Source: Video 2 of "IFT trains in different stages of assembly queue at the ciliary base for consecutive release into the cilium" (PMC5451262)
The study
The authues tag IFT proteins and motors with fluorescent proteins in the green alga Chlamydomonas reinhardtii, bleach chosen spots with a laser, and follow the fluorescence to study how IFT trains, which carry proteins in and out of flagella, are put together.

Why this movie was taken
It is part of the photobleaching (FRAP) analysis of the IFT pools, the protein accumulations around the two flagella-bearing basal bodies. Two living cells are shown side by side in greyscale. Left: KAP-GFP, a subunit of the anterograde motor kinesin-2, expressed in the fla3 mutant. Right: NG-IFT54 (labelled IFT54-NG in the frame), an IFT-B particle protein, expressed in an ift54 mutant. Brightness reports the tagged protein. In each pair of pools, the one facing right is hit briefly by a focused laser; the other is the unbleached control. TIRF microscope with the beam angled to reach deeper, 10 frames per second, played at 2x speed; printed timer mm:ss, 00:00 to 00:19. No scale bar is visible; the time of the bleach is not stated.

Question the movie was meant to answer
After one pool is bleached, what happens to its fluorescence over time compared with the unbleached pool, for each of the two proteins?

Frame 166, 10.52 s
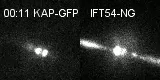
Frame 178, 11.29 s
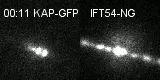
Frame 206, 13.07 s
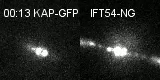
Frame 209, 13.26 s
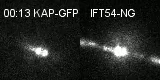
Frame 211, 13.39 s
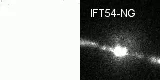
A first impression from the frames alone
IFT54 clumps repeatedly appear at the same short distance outside the unbleached pool, separated by a dim neck. Seen: compact clumps stand just outside the pool at about 9.2, 13.1, 16.8 and 19.0 s, all at roughly the same offset (a little over one pool-to-pool spacing, by eye), with a thin dim neck behind them; those at 13.1 and 16.8 s then travel outward. An inbound clump occupies a similar place at about 6.5 s. IFT54 also lingers as a projection here at about 14.6-15.7 s. Inference: this may be a fixed station where trains finish assembly, wait for motor activation, or have just cleared the transition zone. Two parts of a queue (pool and front train) could explain the neck. Alternative: chance sampling of moving trains in the displayed frames, or saturation making the pool edge look like a neck.

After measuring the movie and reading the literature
Clumps near flagellum entrance are mostly moving trains
Three of the four bright clumps seen just outside the unbleached protein pool are trains that then move outward, although one lingered first and another patch stayed for about two seconds, so this movie does not show a fixed waiting station at the flagellum entrance.

Two decisive tests cannot be run: no transition-zone marker is present, and KAP and IFT54 were not imaged in the same cell. What follows is from one NG-IFT54 flagellum, with one other NG-IFT54 cell as comparison.

The first reader saw four IFT54 clumps standing outside the unbleached pool. Three of four do lie at 8.8-10.3 px; the one at 9.2 s is at 13.9 px. The dim neck is real, below clipping.

Tracking changes their meaning. Three of four clumps move outward, at about 15 px/s; the fourth appears as the movie ends. Two of the three cross 8-10 px without stopping. The 13.07 s clump sits at 9.3-9.8 px for about 0.4 s first, which favours the reader. A separate patch stays near 9 px from about 13.5 to 15.6 s with short lapses. Two of nine bright episodes at 9 px exceed 1.5 s, but episodes as long or longer occur at 25 and 34 px.

Is the place special? With static brightness divided out, 8-10 px shows no excess of peaks or longer runs in three of three flagella from two cells. Before that correction, the right flagellum of Video 6A has a clear excess at 7-9 px and the left at 11-13 px. The correction would also erase a permanently occupied station, so that version stays open. KAP-GFP has a lasting shelf outside the unbleached pool in two of two KAP cells, clear on one side only.

Trains look slow beside the pool: outbound speed roughly doubles in Video 2 and rises two- to threefold in Video 6A. A sloping flagellum or true slow entry could both do this; the cause is untested. Inbound speeds in Video 2 change little, which weakens the geometric reading.

The source paper already shows clumps just outside the pool that depart (Fig. 5D), exiting and returning trains (Fig. 5C), curved tracks near the pool (Fig. 5F-I), and stationary NG-IFT54 bands along flagella (Fig. 3-supp 3). In the passages read it describes no fixed stop beyond the pool. Paused trains, including near the cell body, are known in Chlamydomonas (PMC3679542); a brief kinesin pause then slow entry is mapped in C. elegans (PMC11043347).

Conclusion: clumps and neck are real, and one clump lingered, but a fixed stopping place is not supported by this movie.

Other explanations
1. Fixed station (assembly, motor activation or past the transition zone), about 10%. For: three of four clumps at 8.8-10.3 px; 0.4 s linger before one departure; holds near 9 px; raw excess on the Video 6A right flagellum; lasting KAP-GFP shelf outside the unbleached pool in 2 of 2 KAP cells (Video 2, about 5-9 px out; Video 7, maximum at x=88-89 with a dip at 92, about 8-9 px outside the pool at 97). Against: 2 of 3 outbound clumps cross without stopping; no excess after removing the static profile; left and right offsets differ in Video 6A (11-13 against 7-9 px); the KAP shelf is clear on one side only.
2. Transient non-positional pause, about 15% as main explanation, and the likeliest reading of the two-second hold. For: similar holds at 25 and 34 px. Against: the hold is near the pool.
3. Saturation makes the neck, under 5%: neck below clipping; clumps detach and move.
4. Repeated frames: excluded, removed first.
5. Drift: unlikely; the pool stays put while clumps move.

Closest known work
PMC5451262 (source, opened): clumps leaving and entering the pool, curved tracks near it. Nearest match.
PMC3679542 (opened in passages): paused IFT trains in Chlamydomonas flagella; without calcium, immotile trains gather near the cell body. Differs: linked to adhesion and gliding, no set offset from a pool.
PMC11043347 (opened in passages): C. elegans kinesin-II pauses about 0.4-0.8 s at the base, then moves slowly through the transition zone and speeds up after about 1 micrometre. Differs: organism, single molecules.
PMC11970479 (abstract only): delivery of IFT proteins to the C. elegans base.
Left as new: only the possible fixed offset in Chlamydomonas, which the tests here did not support.

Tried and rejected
- Video 2 speeds and correlation times in a check used a wrong frame interval (0.064 s); replaced by a check (0.095 s). Video 6 values stand.
- Raw peak-position counts are biased by static brightness; repeated with the slow profile removed, which in turn cannot see a permanently filled station.
- Structure-tensor slow fraction: biased by the pool edge.
- The automatic track for the 7.2 px peak at 9.2 s jumped between objects and was not used.
- The Video 7 KAP crop in a check missed the flagellum; redone in a check.
- Pixel size is not stated, so distances stay in pixels.

